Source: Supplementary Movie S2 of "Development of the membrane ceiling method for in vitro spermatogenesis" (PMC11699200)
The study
The authors culture small pieces of mouse testis in a device that holds the tissue between a microporous membrane on top, through which medium supplies nutrients, and an oxygen-permeable base. They test membranes, base materials and media, and image the tissue from below with inverted microscopes.

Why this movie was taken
It is a test of following one whole piece of tissue over a long culture. The tissue carries two transgenes (GARN mice); only the green channel is shown here. Green is Acr-GFP, a germ-cell marker expressed from the pachytene spermatocyte stage onward, which labels the acrosome in spermatids. The base is PMP (4-polymethyl-1-pentene polymer). Images were taken once per week for 14 weeks on a BioStation CT with tiling, one frame per week, single panel. Pieces were generally taken from 7-day-old males; age and medium are not stated for this movie. No clock or scale bar is printed; the device's round culture chamber is 5 mm across by design.

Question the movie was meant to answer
How do the Acr-GFP signal and the extent of the tissue piece behave over weeks of culture, and where in the tissue is signal found?

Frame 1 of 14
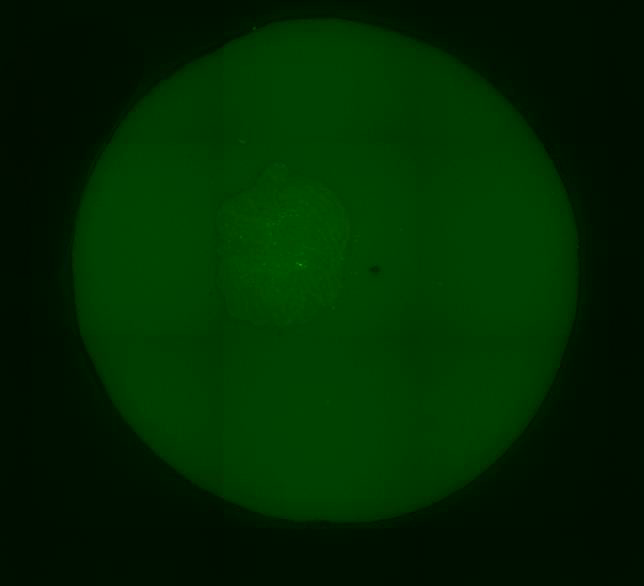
The testis piece is a flat fragment of seminiferous tubules, in which Sertoli cells nurse germ cells, peritubular cells wrap each tubule, and interstitial Leydig cells and macrophages fill the gaps. Spermatogonial stem cells divide at the tubule wall, and their progeny enter meiosis and become haploid spermatids. With no blood flow, the slice depends on medium diffusing through the membrane above and oxygen through the PMP base, so thinness decides which cells survive. Acr-GFP switches on in pachytene spermatocytes and later marks the acrosome, so it reports meiotic progress; it does not show spermatogonia or somatic cells, nor prove that sperm form. Weekly imaging asks whether, where and for how long germ cells reach that stage, and whether the tissue holds together.

At this first time point the piece is compact, roughly 1.3 by 1.6 mm judged from the 5 mm chamber, with a small lobe at one edge. It barely exceeds the chamber's background glow, and no tubule stands out as Acr-GFP-positive. If it came from a 7-day pup, its germ cells would be mostly spermatogonia and earliest meiotic cells, too young for the reporter. The few bright specks near the centre are probably autofluorescent or dying cells, though rare early expression cannot be excluded.

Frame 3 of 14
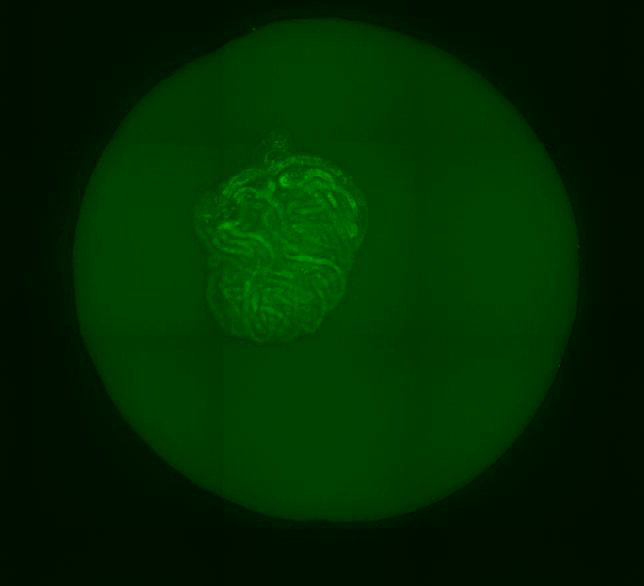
Germ cells in many tubules have now progressed to the pachytene stage of meiosis and switched on Acr-GFP. The reporter first appears one week on as short, scattered tubule segments. By the second week it follows long, winding stretches of tubule through most of the piece, brightest along the margin on either side of the small lobe. The darker gaps between tubules fit a germ-cell signal rather than general tissue glow. If the donor was 7 days old, this timing matches the first spermatogenic wave, in which pachytene cells appear around day 14 in vivo. The patchy start probably reflects local differences in germ-cell progress or survival; spermatids cannot be identified at this scale.

The piece also enlarges to about 1.7 by 1.95 mm, with more than half of the gain in the first week. Dividing Sertoli cells and accumulating germ cells probably lengthen and thicken the tubules, but flattening under the membrane could contribute. The lobe shows only specks of reporter, although bright-field images of the same piece show that it is an intact looped tubule. Its germ cells therefore seem to lag or die, rather than the tubule itself being absent.

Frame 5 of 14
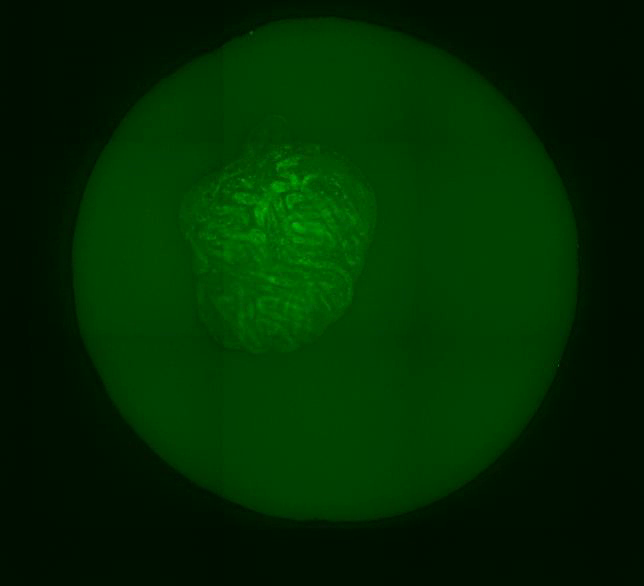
Meiosis is being sustained in the interior of the piece, while tubules near the edge are losing their Acr-GFP-positive germ cells. The curved tubules beside the lobe, brightest at the second week, fade and break into specks, first evident at the third week, when the piece as a whole also dims slightly. By the fourth, thick, short Acr-GFP-positive segments crowd the middle of the half nearer the lobe, and a signal-poor rim surrounds them. Newly maturing cells probably joined or replaced the first cohort inside, while germ cells at the edge died or detached; shifting tubules or focus could account for part of the pattern. Spermatids are possible by now but not resolved.

A lit interior suggests that medium from above and oxygen through the base reach the centre, which often degenerates in thicker, rounded cultured pieces [PMC6780044]. The piece spreads to about 2.0 by 2.2 mm, mostly in the last week. Bright-field images of the same piece show the rim beside the lobe packed with parallel tubules, so it is dim because those tubules lack late germ cells, not because somatic cells have crept outward. In another testis culture method, long-lasting spermatogenesis likewise sat just inside the outermost tubules [PMC4759809]; why the edge does worse here is not shown. The small lobe has lost its speckles, so its few positive germ cells probably did not persist.

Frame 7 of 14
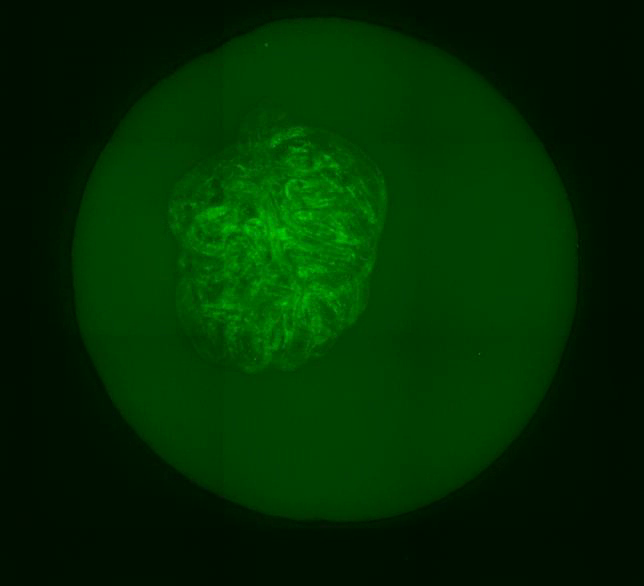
Germ cells are now entering or accumulating in Acr-GFP-positive stages across nearly the whole piece. At the fifth week the signal strengthens in both halves, by about a third on average and most in the centre, and the half away from the lobe takes part. By the sixth, bright tubule stretches run through the centre and toward most margins, but the average signal has levelled off. The chamber background stays steady, so brighter illumination is an unlikely cause, though flattening could bring more tubules into focus.

If the donor was 7 days old, the first wave could already have formed spermatids. The new signal therefore probably includes later cohorts from dividing spermatogonia, but delayed or arrested spermatocytes could also contribute. Signal returns close to part of the margin at the fifth week, so the earlier edge loss was at least partly temporary, although the flanks beside the lobe dim again by the sixth.

The piece spreads further, to about 2.2 by 2.5 mm, mostly in the fifth week. Its tubules remain recognisable and look coarser in bright-field images of the same piece, so tubule thickening probably contributes to the spread. Dark patches on one flank beside the lobe probably mark tubules lacking late germ cells, or widened interstitium. The small lobe stays dim.

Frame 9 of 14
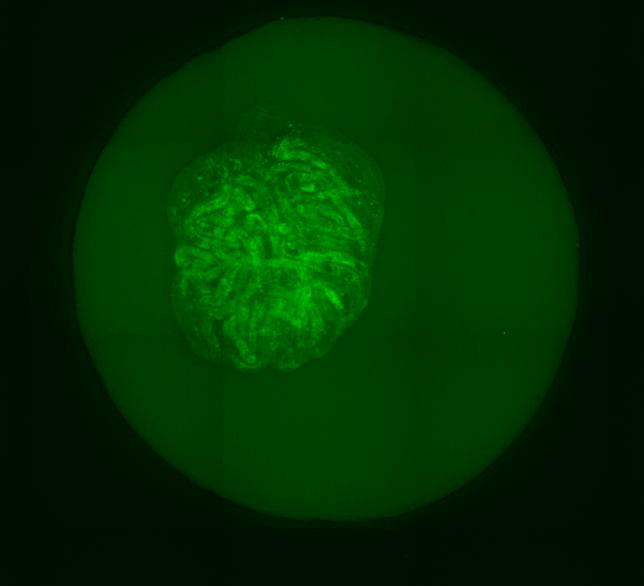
Seminiferous tubules keep meiotic or post-meiotic germ cells in steady supply, while the set of positive tubules changes. At the seventh week the reporter does not fall overall. It thins at one corner of the half away from the lobe, but looping tubules at the margin opposite the lobe gain signal, with brighter sides and dim cores. Germ cells around a lumen, or loss of cells from the tubule centre, would both give that look. By the eighth, brighter and more continuous tubules run through the middle and the half away from the lobe, which shows the clearest gain of the interval. Sharper focus may add to the clarity, but the chamber background is nearly steady.

In mice, spermatogenesis from spermatogonium to released sperm takes about 35 days, so eight weeks of signal favours renewal from spermatogonial stem cells; long-lived arrested cells remain possible. In a related device, positive cells in a single tubule vanished by day 47 and new ones had grown by day 54 [PMC4759809], so changes within a week or two are plausible.

The flanks beside the lobe stay a dim, speckled rim, so the margin's recovery did not last there. Bright-field images of the same piece still show tubules running to that edge, so germ cells were probably lost rather than tubules drawn inward. The piece stays near 2.2 by 2.5 mm, so spreading has almost paused while its tubules continue to change.

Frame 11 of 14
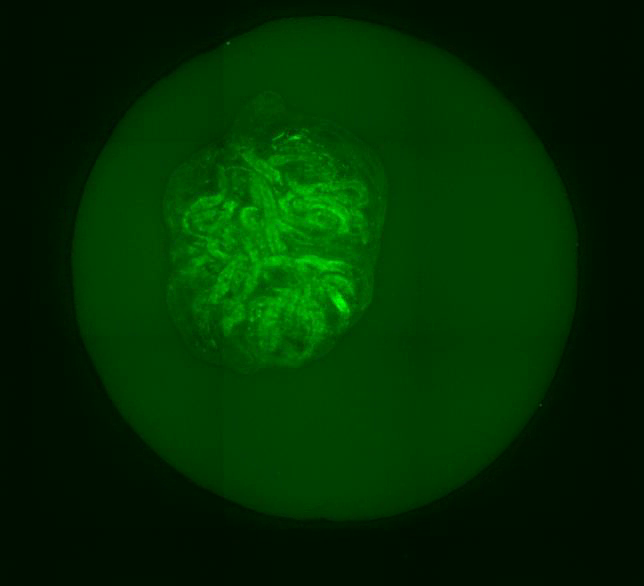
Acr-GFP-positive germ cells are becoming concentrated in fewer, well-defined tubules, while neighbouring stretches lose theirs; the signal of the whole piece hardly changes, so gains offset losses. At the ninth week the reporter turns patchy: loops at the margin opposite the lobe and along one side fade, and signal-poor gaps open inside. By the tenth, broad continuous tubules run from near the lobe into the centre and loop on either side, so germ cells there have probably persisted or been replenished. Some of this clarity may come from focus or tubules shifting.

A long tubule on one flank beside the lobe is still bright at week nine, then is reduced to sharp streaks and specks a week later. That probably reflects germ-cell death or shedding, leaving debris or autofluorescent remnants. By contrast, a short segment on the same side, farther from the lobe, stays bright throughout. Overlapping cohorts could sustain it, but so could arrested spermatocytes.

The main body creeps up to about 2.25 by 2.6 mm, and bright-field images of the same piece show tubules still filling the dim rim. Tubule structure therefore outlasts germ-cell signal at the edge, probably maintained by somatic cells.

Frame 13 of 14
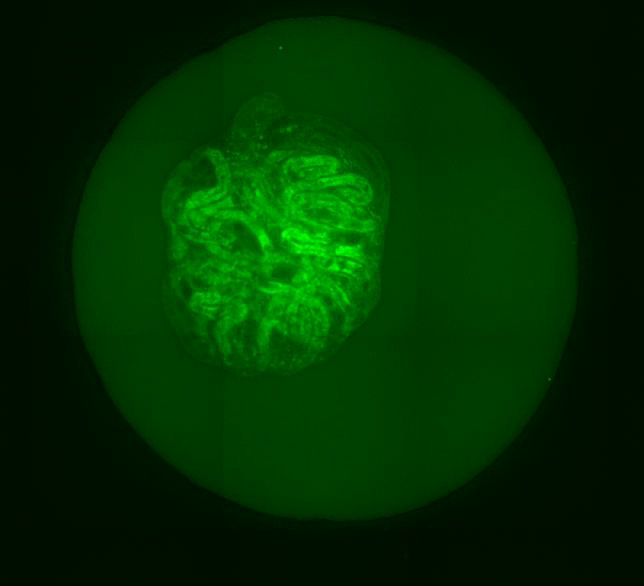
Germ cells at Acr-GFP-positive stages are again filling tubules across most of the main body, after another uneven week. At the eleventh week the average signal slips a little: the broad tubules running from the lobe to the centre and much of one flank away from the lobe dim, while a curved tubule on the opposite flank from the debris and a fan of tubules away from the lobe stand out. By the twelfth, that curved tubule persists, and bright tubules pack the centre and both sides. The average signal rises by more than a third in that week, the largest gain since week five, against a steady chamber background. The narrowing to fewer tubules I described earlier was therefore temporary.

Such rises and falls have been reported in single cultured tubules, where the authors conjectured that Sertoli cells clear dying Acr-GFP-positive cells and remaining precursors supply new ones [PMC10079070]. Many tubules here have bright sides and a dimmer core, probably germ cells around a lumen. The short bright segment is gone by week eleven, which weakens the idea of stably arrested cells there. Renewal from stem cells is the likelier overall source, though tubule movement or focus may contribute.

The rim beside the lobe stays dim, but from week eleven faint tubule outlines appear in it and in the lobe, which may mean a few positive germ cells or only tissue glow. Overall extent barely changes. Dark internal gaps probably mark interstitium or germ-cell-poor tubules.

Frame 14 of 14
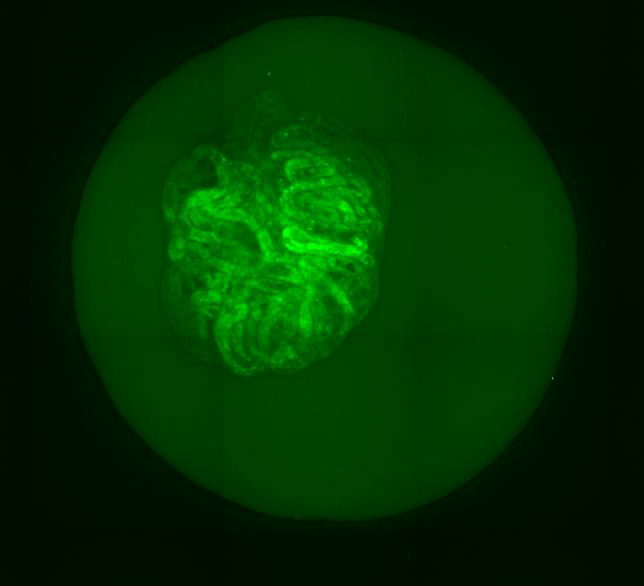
Germ cells are still reaching Acr-GFP-positive stages in the thirteenth week, with gains in some tubules and losses in others, so the average signal holds at its highest level. Opposite the lobe, looping tubules fill with reporter out to the margin. On one flank, broken segments become one continuous, bright tubule, and the dark central gap largely closes. The curved tubule keeps its signal toward the centre, but its limb nearest the lobe dims, probably through germ-cell loss or release. Tubule movement or focus may explain some rearrangement.

Faint tubule outlines persist in the rim beside the lobe and in the lobe itself, though both stay far dimmer than the interior. Bright-field images of the same piece show ordered tubules there, so the tubules survive while few germ cells reach the reporter stage.

Thirteen weeks is more than twice the roughly 35-day mouse programme, so signal that fades and returns points to stem cells still supplying new cohorts. In a comparable device, mouse testis tissue kept making sperm for six months [PMC4759809]. The extent, about 2.3 by 2.65 mm, has not shrunk, which suggests that somatic cells keep the tubules standing. Acr-GFP alone cannot show whether sperm were completed.

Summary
Spermatogonial stem cells at the tubule wall, supported by Sertoli cells, supply germ cells that enter meiosis; Acr-GFP appears once these reach pachytene. At week 0 (frame 1) no tubule clearly carries the reporter. Short positive segments appear at week 1 and long tubules by week 2, matching the first wave if the donor was 7 days old. By week 4 (frame 5) signal concentrates in the interior of the half near the lobe, then rises across most of the piece at week 5.

From weeks 7 to 13, individual tubules dim and brighten on different schedules, while the whole-piece average climbs. It dips only slightly at weeks 9 and 11, then rises by more than a third at week 12. Signal beyond twice the roughly 35-day mouse programme favours stem-cell renewal, although long-lived arrested cells are not excluded. The main body grows from about 1.3 by 1.45 mm without the lobe to 2.2 by 2.5 mm by week 6, then slowly to 2.3 by 2.65 mm. Tubule growth and flattening probably both contribute; bright-field images of the same piece show coarser tubules as it spreads.

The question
The movie answers this partly: clearly for signal duration and extent, less so for germ-cell stage. Acr-GFP is absent or negligible at frame 1, present from frame 2, widespread by frame 7, and strongest at frames 13 and 14. The piece's projected area roughly triples, mostly by frame 7, and does not shrink afterwards. Signal follows tubules through the centre and, at times, to the margin opposite the lobe (frames 9 and 14). It is weak or speckled in the lobe and the rim beside it (frames 5, 9, 11), with faint outlines from frame 12. One piece, without cellular resolution, cannot show spermatids, sperm or reproducibility.

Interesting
1. Tubules fluctuate independently. The short bright flank segment of frames 9 and 11 is lost by week 11, yet a tubule in nearly the same place is positive at frame 14. Successive cohorts could explain this; movement or focus could too. Similar loss and return was seen in a microfluidic device [PMC4759809] and in isolated tubules, where clearance of dead cells by Sertoli cells was proposed [PMC10079070]. Confidence is moderate. Daily confocal imaging with stem-cell lineage tracing or EdU pulses would test it.

2. The lobe and adjacent rim persist while largely lacking signal. Bright-field images of the same piece show ordered tubules there, which argues against somatic outgrowth. They may be Sertoli-only tubules or hold germ cells blocked before pachytene. Confidence in the pattern is high, in its cause low. Whole-mount staining for SOX9, GFRA1, DDX4 and SYCP3, plus TUNEL, would separate these; oxygen and thickness mapping could explain the location.

3. Later tubules look broader, often with bright sides and dim cores (frames 9 and 14). Sertoli cells may have formed a barrier and secreted luminal fluid; core cell loss is an alternative. Confidence in the broadening is moderate, in its cause low. Optical sections, claudin-11 staining and a biotin tracer would test this.

